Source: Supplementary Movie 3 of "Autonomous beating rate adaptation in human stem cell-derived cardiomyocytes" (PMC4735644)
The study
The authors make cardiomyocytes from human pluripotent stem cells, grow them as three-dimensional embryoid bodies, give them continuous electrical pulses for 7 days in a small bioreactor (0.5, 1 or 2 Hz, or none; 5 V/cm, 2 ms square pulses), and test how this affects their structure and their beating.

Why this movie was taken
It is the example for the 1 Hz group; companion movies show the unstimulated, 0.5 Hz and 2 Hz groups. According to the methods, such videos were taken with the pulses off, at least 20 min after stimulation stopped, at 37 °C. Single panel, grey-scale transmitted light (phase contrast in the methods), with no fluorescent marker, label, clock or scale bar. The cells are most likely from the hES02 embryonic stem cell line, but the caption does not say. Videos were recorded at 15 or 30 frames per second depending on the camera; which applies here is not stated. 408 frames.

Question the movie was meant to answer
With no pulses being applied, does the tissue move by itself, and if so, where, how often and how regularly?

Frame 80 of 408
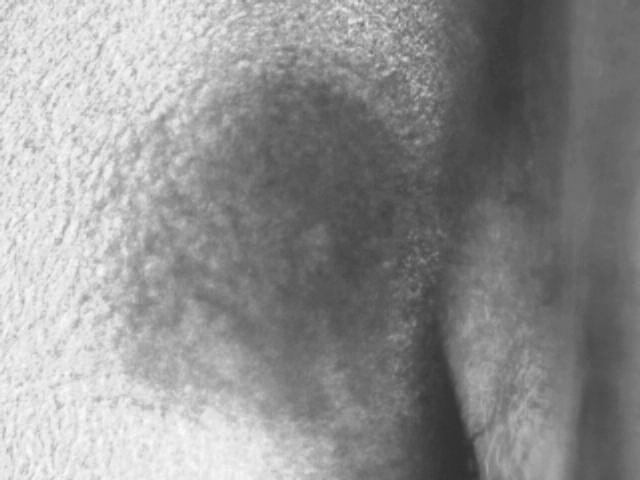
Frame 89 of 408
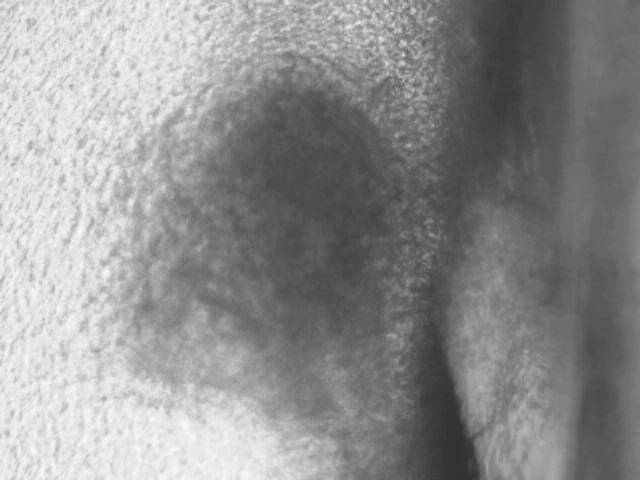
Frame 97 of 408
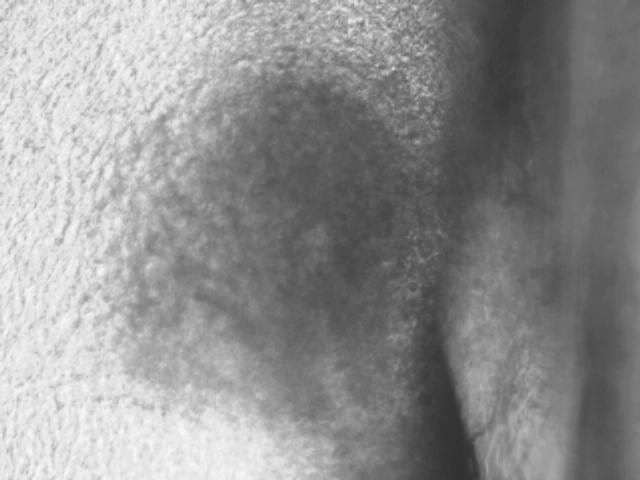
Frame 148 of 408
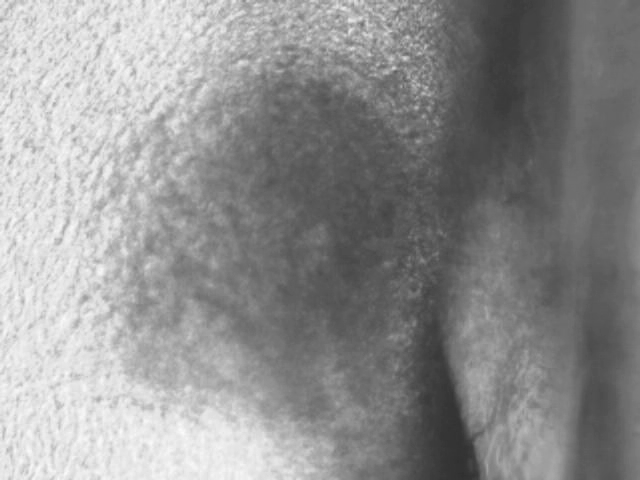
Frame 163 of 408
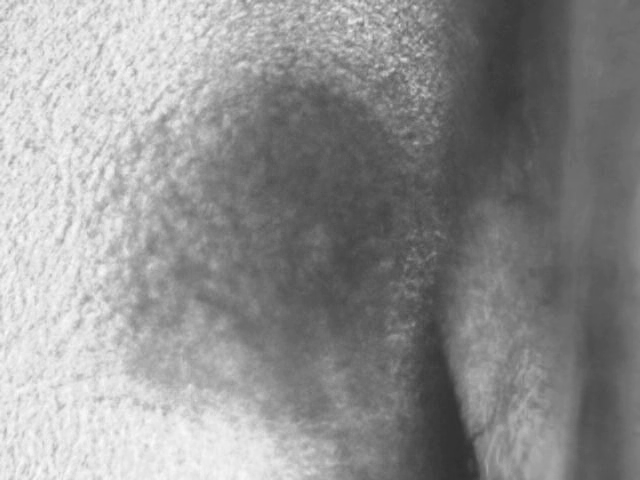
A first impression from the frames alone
Cycle length seems to depend on when the outside tug falls: a possible biphasic phase response (modulated parasystole). Seen, using the note timings: the two cycles with a lone mid-pause tug are the two longest. In the second cycle the tug starts near 113, about 33 frames after the beat onset at 80, and the cycle lasts about 70. In the third it starts near 185, about 34 after the onset at 151, and the cycle lasts about 66. Where a possible tug falls on the tail of the recoil (after beats 1, 4 and 5, roughly 12 to 18 frames after onset), cycles are 56, 54 and 58. The one late tug (near 374, about 45 frames after the onset at 329) precedes the shortest cycle, 48. Detection in long pauses does not simply explain this, since a tug 33 frames after onset would also fit inside every shorter cycle. Established: a weakly coupled depolarisation can delay a pacemaker early in its cycle and advance it late, as in modulated parasystole. Inference: the mound may have a basic cycle near 56 frames, unaffected by tugs during or just after the twitch, delayed by mid-cycle ones and advanced by late ones. The earlier notes treated the tugs as purely mechanical and the variation as pacemaker drift; this links the two. Coupling could be electrical (weak gap-junction bridge) or mechanical (stretch-activated channels). Caveats: six cycles and a post hoc pattern; two chosen cycles being the two longest has a 1 in 15 chance by order alone, tail tugs may be elastic overshoot, and slow drift could imitate it.

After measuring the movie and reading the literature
Two beating heart-cell regions trade the lead
In one film of human heart tissue, a beating mound and a second region that seems to lie just outside the picture contract almost together at all seven main beats, in four of them with the outside region early and contracting a second time about twelve frames later, while the idea that mid-pause contractions delay the mound rests on only two pauses and is not proven.

The film shows a mound of human heart tissue beating seven times with no pulses. The reader proposed that small outside tugs reset its clock, delaying it in mid-cycle and advancing it late. Nothing here can prove a cause: there is no voltage signal, no view below the frame, no block of coupling, and only six cycles.

The timings hold. Cycles last 56, 70, 66, 54, 58 and 48 frames, and the two lone tugs, 33 and 34 frames after a beat, lie in the two longest. They are real movements towards the lower edge with the same field (cosine 0.96), absent in a control pause.

The tally of tugs was incomplete. Comparing beats frame by frame, four of seven (24, 217, 271, 377) have an outside contraction before or at the mound's start and a second in the recoil. The lead is about three frames in two of these and about one frame in the other two. In the remaining three beats the outside contracts once just after the mound; that tug is inferred, but the fit needs it (R2 0.99 against 0.53) and is stable to leaving out tiles or reference beats. Tail tugs are thus contractions, not overshoot.

All seven mound beats have an outside firing close by; shuffled trains never matched this, though the window was chosen afterwards. Two coupled regions with changing order is the best reading. Against direct capture, contraction spreads through the mound in the same order whoever is early, so an unseen common driver remains possible.

The phase-response idea partly survives. 'Late tug, short cycle' fails: three cycles of 66, 54 and 48 frames end with an early outside tug. The delay rests on two cycles against four, mixed up with how they began. In Movie 2, tugs occur in 10 of 11 pauses at varied phases while every cycle stays within 30.3-31.6 frames, though its coupling is unknown.

A further pattern is that an early outside firing is followed by another 11-12 frames later (4 of 4 against 0 of 3). The second firing tracks the first better than it tracks the mound, so a simple echo is not favoured over a doubly firing source.

The paper plots 'two independently beating areas' in Fig. 2a and analyses rate, area and strain. The nearest paper opened, PMC12900431, already shows delay-then-trigger responses in human heart-cell spheroids. What is left is a spontaneous two-way case, seen in one body. A longer, wider voltage recording, before and after cutting the bridge between the regions, would decide it.

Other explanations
1. Chance alignment of independent foci: below 5%. 2. Elastic overshoot for tail tugs: about 3%; same mound twitch, but tail in only 4 of 7 beats with tug-like field. 3. A third unseen pacemaker driving both by variable routes: about 20%; fits the unchanged contraction order within the mound; untestable in this frame. 4. Pacemaker drift or ordinary variability for the cycle lengths: about 40% for the delay claim; six cycles cannot exclude it. 5. Double firing shortens rather than lone tugs lengthen: cycles after double-firing beats 56, 54, 58; after the others 70, 66, 48. About 20% for the delay claim; not separable here. 6. Codec or focus artefact: about 1%. 7. Mechanical stretch against electrical coupling: untested; the tug moves tissue 0.3 px on average against 2.5 px in a beat.

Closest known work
Nearest: PMC12900431 (opened). Human stem-cell heart spheroids stimulated by light through a coupled spheroid: early input has little effect or prolongs the cycle, later input shortens or triggers, switch at phase 0.38-0.71; used to model modulated parasystole. Same: the reader's idea, and lone tugs near phase 0.6 fall in that range. Differs: imposed one-way stimuli. Left as new: two spontaneous partners whose order varies beat by beat, and an early outside firing followed by a second. PMC8178324 (opened in part): two joined clusters synchronise to a slower interval than either; no lead-swap or double firing in the passages read. PMC5929561 (opened in part): delay or block across a fibroblast spheroid between heart spheroids; same weak-bridge idea. PMC5797104 (search opening only): mechanical entrainment and bursting. PMC4700458, PMC6773847 (search opening only): variability in such clusters. Older work on reflection and parasystole is recalled, not opened.

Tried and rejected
Region intensity traces miss buried tugs; projection on the tug image is distorted in beats. Beat differencing resolved them; no-hidden-tug, shifted-only and tail-only models gave R2 0.53, 0.31 and 0.45. Searched for a changed activation order in the mound: none. Tested a phase effect in Movie 2: none. A simple fixed-delay echo through the mound: not favoured. First script failed on a missing module. Searches in checks gave no closer match.

